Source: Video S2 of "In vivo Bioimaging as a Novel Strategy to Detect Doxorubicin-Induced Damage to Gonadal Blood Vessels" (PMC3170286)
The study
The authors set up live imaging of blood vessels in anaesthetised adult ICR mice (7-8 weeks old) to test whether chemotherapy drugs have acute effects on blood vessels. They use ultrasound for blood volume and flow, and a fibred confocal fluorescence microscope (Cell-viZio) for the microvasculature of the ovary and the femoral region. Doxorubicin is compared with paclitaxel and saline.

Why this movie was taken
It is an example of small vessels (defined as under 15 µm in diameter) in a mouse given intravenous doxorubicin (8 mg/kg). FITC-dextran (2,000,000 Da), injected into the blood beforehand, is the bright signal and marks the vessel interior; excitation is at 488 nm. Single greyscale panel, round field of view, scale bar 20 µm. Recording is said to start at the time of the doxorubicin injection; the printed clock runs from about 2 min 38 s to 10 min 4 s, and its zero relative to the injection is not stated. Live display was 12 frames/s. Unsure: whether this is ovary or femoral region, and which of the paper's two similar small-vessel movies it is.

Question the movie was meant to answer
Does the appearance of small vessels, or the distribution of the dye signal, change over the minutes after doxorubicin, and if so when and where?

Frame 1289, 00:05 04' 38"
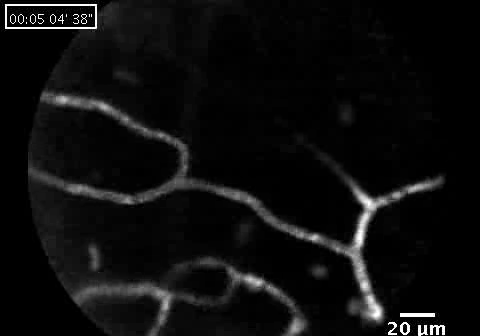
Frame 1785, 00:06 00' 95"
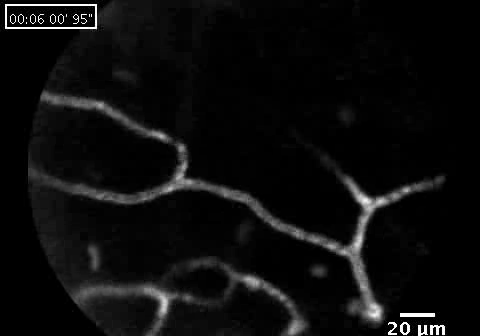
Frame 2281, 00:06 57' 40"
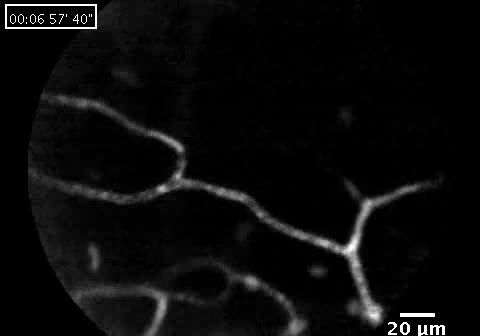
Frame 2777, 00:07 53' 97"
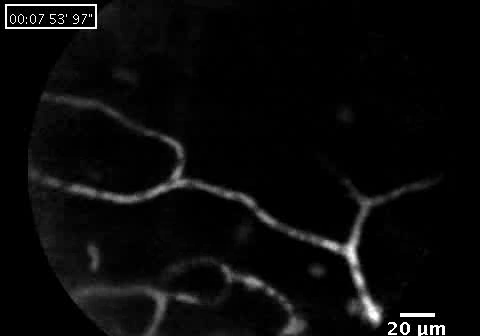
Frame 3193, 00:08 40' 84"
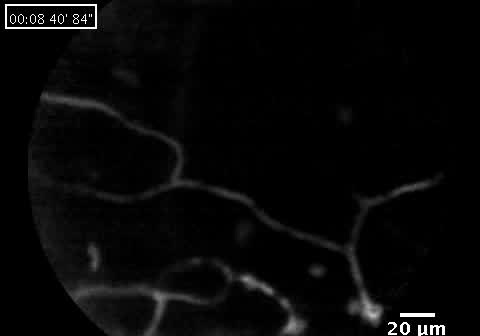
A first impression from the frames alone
Backward drainage of the stalled column coincides with narrowing of the perfused network. Seen: as the stalled column starts to move back to the fork, the bright stub beside the fork shortens and nearly disappears. In the same minute the connected, still-bright capillaries become about 10-20 % thinner by the notes' measurements, while the separate loop and trunk hardly change. Inference: one fall in pressure at the fork would drain a dead-end column and let soft capillaries shrink. If so, the stalled capillary acts as a built-in pressure gauge, reporting a pressure fall well before flow collapses at about 8 min 25 s. The width change is about 1 µm or less and needs care.

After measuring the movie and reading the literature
Stalled capillary drains as connected capillaries thin
In one mouse given doxorubicin, the contents of a stalled capillary slid backward just before and while six connected capillaries thinned by 7-18 %, and afterwards its refilling and draining usually (18 of 20 half-cycles) went with widening and thinning of that network, which suggests, without proving, a shared local pressure.

Three limits come first. Pressure was not recorded, the vessel wall was not labelled, and this is one stalled capillary in one mouse; the only other movie has no such branch.

The long capillary stops flowing at about 3 min 20 s, and its contents fade where they lie. The paper marks this vessel and calls the change narrowing. At 6 min 12 s the stalled contents start to slide back, and the bright edge covers the 18 um to the fork by about 7 min 2 s. All 6 connected capillaries thin by 7-18 % in this period, while two of three trunk/loop vessels change by 3 % or less and the third by 7 %. The retreat clearly comes first in 4 of 6 vessels. Vessels compared at equal brightness still narrow and two fixed spots keep their size. The reader's observation therefore stands, with a small contrast for the loop.

The most useful evidence comes after onset. The column repeatedly refills and drains, and in 18 of 20 half-cycles the network widens or thins in the matching direction; trunk and loop match in 9 of 20. Correlations are 0.66 and 0.72 in two windows, and 0.61 and 0.55 after removing brightness. They survive scrambled surrogates, other detrending widths and omission of the vessels nearest the fork and outlet. A shared fluctuating pressure fits this best, but that cause is inferred.

Several measurements restrict the claim. Only 4 of 6 vessels are coupled in both windows; the upper-left vessel is not. Before 6 min 10 s the column moved back about 11 um and partly returned with almost no width change, and no fast coupling was present. Refilling by about a third restored little width. The column moved nearly as a body, so it need not be a closed dead end. Dye and red cells changed route at the same time, and for three vessels brightness could not be excluded firmly. The branch is thus no calibrated gauge; at most it is a nonlinear indicator. Part of the narrowing may be active or may reflect red-cell content.

The source reports narrowing, without widths, drainage or coupling; Figs 1, 2 and S2 show lower flow in other animals. The dependence of capillary perfusion on pressure is known. What remains new is this linked behaviour of a stalled column and its neighbours. Wall labelling with imposed pressure steps in several mice would decide it.

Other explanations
1. Changed red-cell content or routing alters the dye profile without wall movement (about 0.2). For: routing switches at the same time; right and short brightness follow the refills; for 3 of 6 vessels brightness cannot be excluded. Against: brightness-matched loss and partial correlations. Needs a wall label; cannot be run.
2. Active narrowing by pericytes or endothelium as the main cause (about 0.15). For: width barely returns on refilling; loop vessel also thins; ischaemic pericyte constriction is known. Against: column retreat comes first in 4 of 6 vessels; fluctuations have no measurable lag.
3. Coincidence of plug release and general decline (about 0.05). For: no coupling before 370 s. Against: 18 of 20 half-cycles.
4. Focus, drift or display (about 0.05). For: tissue drift of up to about 8 px earlier. Against: constant spot widths, and no coupling in the trunk/loop mean.

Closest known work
Nearest: PMC3170286 (opened), the source: narrowing and signal loss in this field. Left as new: stall, backward drainage, its lead, and fluctuation of column and widths together.
Nearest in mechanism: PMC7931804 (opened at passages): states that functional capillary density is linearly proportional to capillary transmural pressure, in hamsters after haemorrhage; it did not measure capillary transmural pressure, and no stalled column or single-capillary width is followed in the passages read.
PMC10953087 (opened at passages): review of small capillary diameter changes, including collapse at low pressure; principle only.
PMC9057602 (opened at passages): pericyte constriction and capillary stalling in brain ischaemia; the active rival, no draining column in the passages read.
PMC3779248 (opened at passages): same group; microthrombi proposed after doxorubicin; no capillary widths in the passages read.
PMC5705208 (abstract only): pericytes and no-reflow.
All ten searches were used; older work on shock narrowing and micro-occlusion manometry is recalled but was not found.

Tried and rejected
Rejected: proportional gauge, by the 220-340 s movement and the 438-456 s refill; field-wide focus change; repeated frames; brightness as sole cause in middle, lower left and outlet.
Against the reading: upper left uncoupled, short link coupled in one window only, no fast coupling before 370 s, loop vessel thins 7 %, weak loop correlation after brightness correction.
Inconclusive: width of the stalled column (too dim); band tracking after 390 s; brightness correction in right, short and upper left. First fine-timing script gave no output, replaced by a check. Flow direction and red-cell speed not measurable from every seventh frame. The single vessel in the other movie narrows slowly, 17.8 to 16.0 px, without a column to compare.

